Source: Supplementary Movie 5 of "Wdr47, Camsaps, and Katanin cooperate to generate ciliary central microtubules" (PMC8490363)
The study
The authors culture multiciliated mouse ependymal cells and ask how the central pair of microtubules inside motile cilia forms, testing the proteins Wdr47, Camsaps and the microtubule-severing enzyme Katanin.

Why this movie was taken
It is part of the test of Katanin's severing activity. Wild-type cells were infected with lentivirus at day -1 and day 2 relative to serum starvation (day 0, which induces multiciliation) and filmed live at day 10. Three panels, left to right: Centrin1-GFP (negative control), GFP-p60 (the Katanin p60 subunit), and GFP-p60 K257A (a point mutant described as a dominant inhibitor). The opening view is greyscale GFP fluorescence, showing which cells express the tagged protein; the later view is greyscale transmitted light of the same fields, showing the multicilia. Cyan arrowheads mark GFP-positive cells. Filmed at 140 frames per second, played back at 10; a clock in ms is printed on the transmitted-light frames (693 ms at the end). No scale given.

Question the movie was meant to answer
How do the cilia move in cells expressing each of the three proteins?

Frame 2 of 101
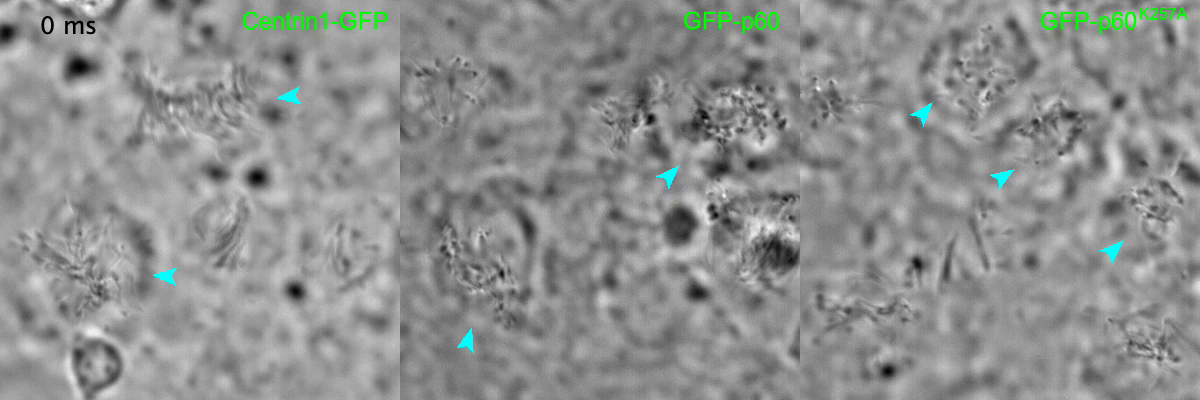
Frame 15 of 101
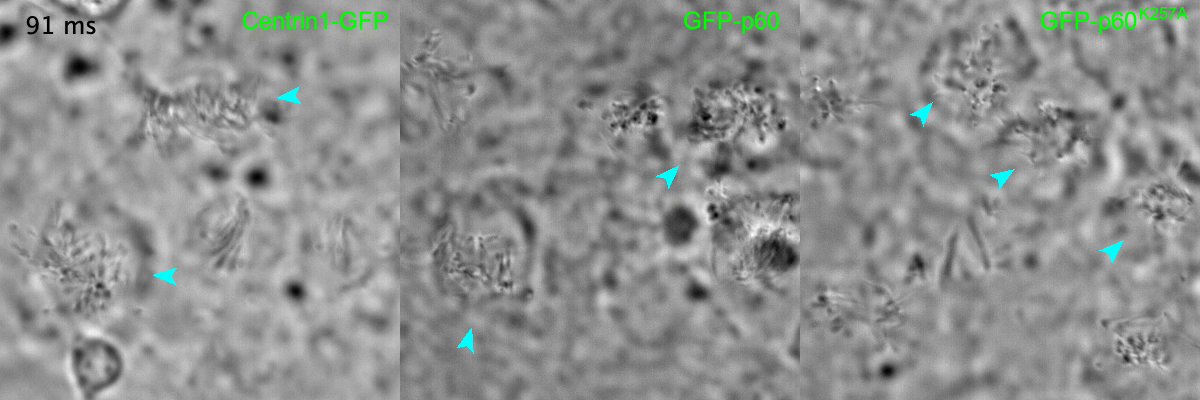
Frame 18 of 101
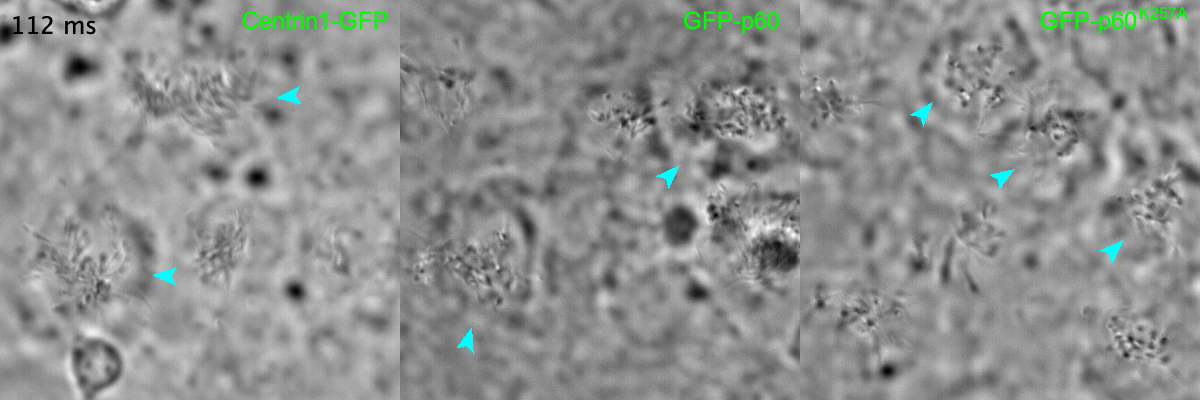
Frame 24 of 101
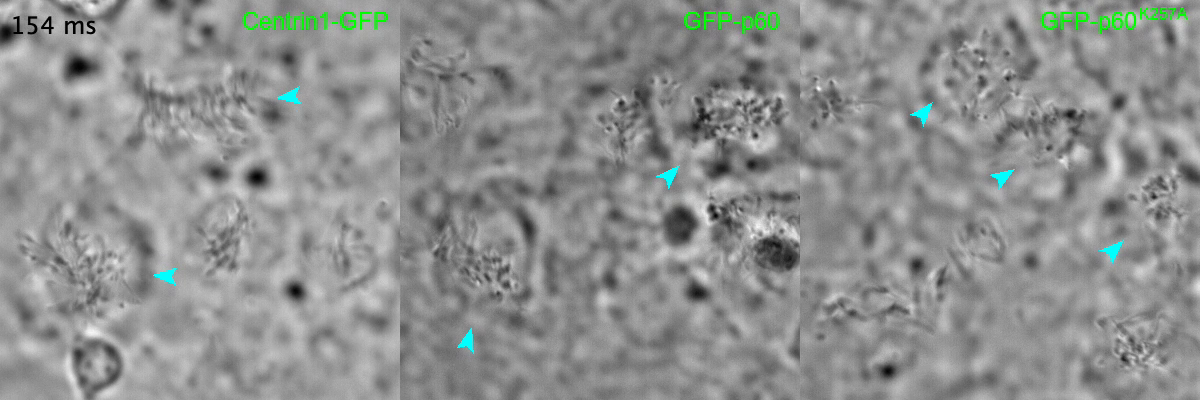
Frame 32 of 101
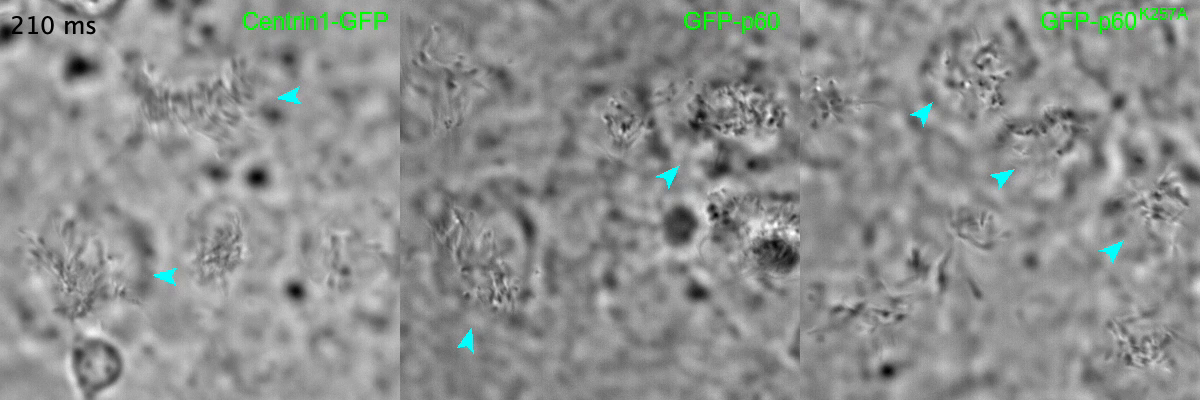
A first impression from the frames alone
K257A tips go round loops while p60 cilia retrace a line. Seen: one tip in the upper K257A tuft closes about eight laps by 686 ms without reversing, and a right-hand tip also circles. The edge cilium of the upper p60 tuft turns back repeatedly along one line, and the lower p60 tuft repeats a shared band. Known: mouse cilia that lose the central pair change from whip-like to rotatory beating (PMC12979858). Inference: blocking Katanin may disturb the central pair, whereas extra active p60 leaves reversal intact. This is the contrast the study was built to test, but it rests on very few followed tips.

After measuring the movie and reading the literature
Blocking Katanin makes cilia circle, as already published
Cilia tips could be followed circling one way in two of three marked cells carrying a blocked form of the cutting enzyme Katanin, which is the result the paper made this movie to show and plots itself.

Motile cilia of brain-lining (ependymal) cells normally beat back and forth, and two central microtubules are thought to hold them in one plane. This movie asks what happens when Katanin is overexpressed (p60) or inhibited (p60 K257A).

The K257A half of the observation holds in 2 of 3 arrowed cells. A rim tip of the upper tuft returns to the top of its path about every 12.3 frames: seven returns are seen by frame 88 and an eighth is due near frame 100, 686 ms. Where the tracker holds it, it makes 3.43 laps with 98% of steps one way; a right-hand tip makes 3.03 flattened laps, 96% one way. Other fragments in these tufts run the other way or cancel, and a stricter follower lost the tip altogether. Frames are neither duplicated nor spliced.

The p60 half fails as written. The isolated upper-left tuft is unmarked with hardly any GFP, and its edge cilium does not clearly retrace a line. In the marked upper-right tuft single cilia cannot be separated, and one tracked tip circles for 2.85 laps.

Loop shape alone does not separate genotypes. Shared direction does better: 46/59, 26/37 and 36/62 tracks clockwise in the three K257A cells, against 44/106 and 14/41 in two p60 cells and 36/70 in the one testable Centrin cell; only the first survives correction. An arrowless tuft in the K257A panel also leans clockwise, 30/44. No other opened movie repeats K257A in wild-type cells. In Wdr47-/- cells the bias is 35/48 (Movie 1) and 140/196 (Movie 2), and with K257A 135/184 (Movie 6), against 11/26 in wild type; Movie 6 p60 is also raised, 75/119.

The cause is untested here: filmed cells had no EM. The best explanation is the authors': inhibiting Katanin prevents central-pair formation, so cilia rotate. They report rotatory cells up 40.7-fold, Hydin lost in 46.7% of cells and no central microtubules in 56% of axonemes. Fig. 7e plots tip paths for apparently the same cells, and the movie title states the result. 'p60 leaves reversal intact' overstates: Fig. 7e and the review file show a mild but significant rise in abnormal beating.

Rotation after central-pair or radial-spoke loss is established elsewhere, including clockwise rotation in Rsph4a-null ependyma. All that is left is a possible common direction, weak in this movie. The finding is largely real but is the intended published result, so it scores low.

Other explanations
1. Planar beat seen obliquely, or separate effective and recovery paths, giving closed loops. Real for single cilia: unsigned loopiness does not separate genotypes in my hands (Movie 1 wild-type 55% looping windows, knockout 51%), and the unmarked p60 upper-left edge cilium goes round. Against it as the whole story: the shared direction in K257A right and in Wdr47-/- panels. About 5%.
2. Tracker swaps between neighbouring tips. An unbiased nearest-tip follower lost the K257A tip and returned 0.06-1.13 laps; the frame-by-frame series still shows a tip returning each period, though its identity through the hidden lower arc is assumed. About 2%.
3. Culture-to-culture difference rather than the construct. The arrowless lower-right K257A-panel tuft, GFP 45 against local background 60, is 30/44 clockwise, p=0.023 uncorrected. It may be weakly expressing or out of GFP focus. Not excluded by one field; countered by the paper's three experiments of at least 34 cells per condition. About 3%.

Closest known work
Nearest: PMC8490363 (opened; source), the same result with the same movie, cell counts and EM; nothing substantive is left as new. PMC12979858 (opened): Jhy knockout disrupts distal central microtubules and gives rotational beat with decreased frequency in mouse ependymal cultures; cites Liu 2021 for central-pair loss. PMC7147805 (opened): Rsph4a knockout, clockwise rotation in trachea, clockwise mixed with other motion in ependyma, anticlockwise in oviduct; radial spoke heads, not Katanin. PMC5761721 (opened): Katnal1 missense mouse, ependymal beat slowed (22.4 to 14.3 Hz) and dyskinetic; different paralogue. PMC11104772 (abstract only): Katnal2 knockout, longer and faster ependymal cilia. PMC3540033 (abstract only): Chlamydomonas katanin p60 (pf19) and p80 (pf15) are flagellar motility mutants.

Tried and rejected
Unsigned loop index: rejected as a discriminator (Movie 1 wild type 55%, knockout 51%). Pixel optical-flow handedness: rejected, because its positive control failed (Movie 1 WT +0.089, KO +0.103) although it separated Movie 6 (Centrin +0.11, K257A +0.71); it also disagrees with tip tracks in the right K257A tuft (-0.08). Unbiased nearest-tip follower (0.06-1.13 net laps) and annulus travelling-wave test (K257A upper 0.58 and right 0.67 clockwise, but p60 upper-left 0.74 and Centrin 0.62): neither recovered the visible K257A tip, so they do not count either way. Lap timing therefore rests on reading the montage, unblinded. The long automatic tracks come from a linker with velocity prediction, which favours continued motion. Beat frequency: marked K257A tufts about 9-11.5 Hz by intensity against 15-19 in marked Centrin tufts, but the marked p60 upper-right tuft is also about 10 and the lower about 15, and unmarked tufts span 11-16, so not pursued as a construct effect.

